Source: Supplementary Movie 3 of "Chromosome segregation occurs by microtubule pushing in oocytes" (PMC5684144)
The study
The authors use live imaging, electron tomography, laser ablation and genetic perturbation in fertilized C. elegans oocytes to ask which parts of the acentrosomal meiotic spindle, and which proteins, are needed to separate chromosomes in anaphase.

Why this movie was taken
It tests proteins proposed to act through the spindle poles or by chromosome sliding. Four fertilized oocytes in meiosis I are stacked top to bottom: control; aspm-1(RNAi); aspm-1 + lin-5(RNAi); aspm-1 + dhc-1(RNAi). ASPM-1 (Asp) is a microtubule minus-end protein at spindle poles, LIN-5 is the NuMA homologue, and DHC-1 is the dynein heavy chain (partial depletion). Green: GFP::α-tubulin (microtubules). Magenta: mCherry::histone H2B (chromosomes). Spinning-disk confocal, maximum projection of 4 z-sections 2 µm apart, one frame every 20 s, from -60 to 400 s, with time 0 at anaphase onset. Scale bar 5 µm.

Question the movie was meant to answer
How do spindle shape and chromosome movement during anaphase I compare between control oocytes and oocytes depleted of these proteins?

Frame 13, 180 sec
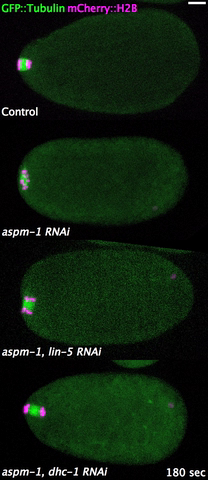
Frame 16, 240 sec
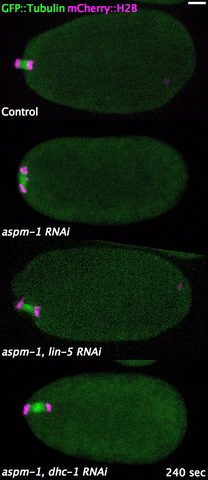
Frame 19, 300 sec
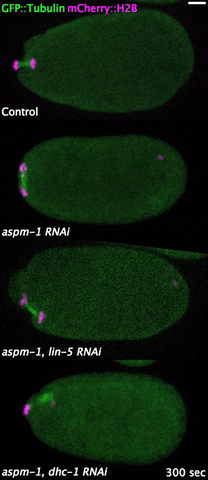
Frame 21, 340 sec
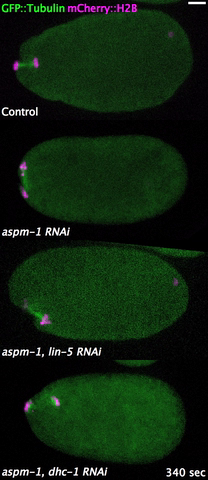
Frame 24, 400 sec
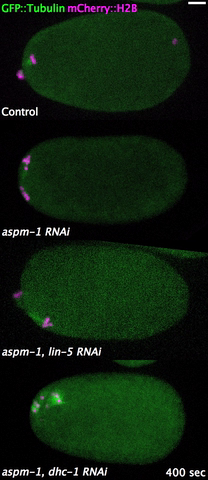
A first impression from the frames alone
New tubulin assembles around both retained chromosome sets by about 320-400 s, as H2B bars break into spots, while the other three oocytes still show only a dying midzone. Frames: midzone tubulin falls to near cytoplasmic level by 320-340 s, then tubulin brightens beside and around both sets. Their H2B bars loosen into separate spots by 380-400 s. Control, aspm-1 and aspm-1 + lin-5 show no such recovery by 400 s. Knowledge: oocyte chromatin nucleates meiosis II spindles after anaphase I, normally only around the retained set because the other has been discarded. Inference: chromatin kept in the cytoplasm starts meiosis II assembly twice in one cell, and this oocyte may enter it early relative to its anaphase onset. Alternatives are relocated midzone tubulin, or an onset assigned late in this oocyte. The inner set gathers more tubulin than the outer, which could reflect chromatin amount, depth or distance from the cortex.

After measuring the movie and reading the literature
Both chromosome sets kept inside regain microtubule signal
In one worm egg that seems to have failed to expel its first discarded chromosome set, microtubule signal fades after the first division and then returns at both chromosome sets, as if the second division were starting in two places.

A worm oocyte normally discards one chromosome set into the first polar body, and the set left behind builds the meiosis II spindle. The first reader saw tubulin return around both sets in the aspm-1+dhc-1 oocyte and proposed two early starts of meiosis II.

What was not tested comes first. There is no membrane marker, meiosis II marker or photoactivation, and no bipolar spindle forms by 400 s. Failed extrusion is read from cell shape.

The observation holds in this oocyte. Tubulin excess falls from 17313 at 220 s to 4689 at 340 s, then reaches 19225 at 400 s. Relative to cytoplasm, the inner set rises from 1.58 to 2.37 and the outer from 1.14 to 1.81 between 320 and 400 s, while H2B peaks fall and the bars split into spots. The inner set's earlier dip is partly loss of focus; the outer set stayed in focus. The signal overlies chromosomes until a wider cloud appears at 400 s.

Measured alike, a clear rise at both sets with splitting of both occurs in 1 of 15 segregating oocytes. The Movie 6 triple-depleted oocyte agrees in part: furrows regress and both sets split, but only the upper set holds a tubulin rise; the lower ends below its start. The zwl-1 oocyte gains a little at both sets, with midzone still present. aspm-1 alone is ambiguous.

Controls narrow the claim further. A Movie 7 control opens its retained set at 405 s, and its true polar body also brightens, yet that chromatin stays compact. So tubulin on an outer set is not by itself evidence of meiosis II; splitting of the outer chromosomes is the better sign. The timing is also near control, and this oocyte's sets resolve earlier than its control's (120 versus 220 s), so early entry is unsupported.

My reading, at about 0.7, is that extrusion failed and both retained sets began meiosis II. Midzone relocation is unlikely because the total rises after the midzone is gone. The cause is unknown.

The paper follows distance only; Fig. 4c stops at 320 s, and I found no comment on this in the Results read, Methods or supplement. The principle is known: unextruded sets join meiosis II after eggshell loss and after Ran-GEF depletion, where they merge into one spindle and control films also fail in 1 of 10. What remains is tubulin return at two separate sets in one oocyte: modest interest.

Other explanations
Relocated midzone tubulin: total rises about fourfold after the midzone has gone; unlikely, 0.1, but not tested by photoactivation. | Focus or compression artefact: explains part of the inner set at 280-320 s, not the later rise with falling H2B; 0.05. | Outer set sits in a sealed or nearly sealed polar body with brightening remnant tubulin: this does happen in Movie 7 control (outer 0.85 to 1.35, 375-405 s) and a tubulin spot persists on the bmk-1 polar body; against it, the outer H2B splits and stray chromosomes lie between the sets; 0.2 for the outer set. | Soluble tubulin gathering around chromosomes, reported to re-accumulate at metaphase II: cannot be separated from polymer here, but is also a meiosis II sign. | Onset assigned late in this oocyte: possible (0.3) and would explain apparent earliness; faster anaphase B in all aspm-1 conditions is an alternative.

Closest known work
Nearest: PMC11042349 (opened, passages; journal version PMC11222656 seen in search only). Ran-GEF (RAN-3) depletion gives faster anaphase I and failed first polar body; cortex-bound chromosomes merge into the metaphase II spindle in 5/16 films, and 1/10 in controls of the same strain, which the authors say may be an imaging or background artefact. Same: fast anaphase, unextruded set joins meiosis II. Different: gene, and one merged spindle. PMC1635065 (opened, passages): eggshell gene loss, first polar body not extruded, all maternal DNA enters meiosis II with 12 chromatid pairs. Same principle, different cause. PMC7571700 (opened, passages): cls-2 and mei-1 oocytes fail extrusion, sometimes after furrow regression. PMC10156168 (opened, passages): PLK-1 and extrusion, no two-site regrowth in what I read. PMC8963883: abstract only. Left as new: tubulin returning at two still separate sets, in one oocyte lacking ASPM-1 and part of its dynein.

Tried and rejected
Annulus 2 px outside H2B: no rise until 400 s, so 'beside the sets' was narrowed; that script crashed on the aspm-1 row and was replaced by checks. Claim of a full repeat in Movie 6 withdrawn: the lower set does not hold a rise. Claim that controls show no recovery narrowed: Movie 7 control inner set 1.58 to 1.82 and outer 0.85 to 1.35 at 375-405 s (with a jump in H2B peak for the outer, 169 to 246), and Movie 5 control outer 2.12 to 2.43 at 360-400 s. Early entry rejected. cls-2 rows do not segregate, so they cannot test it.

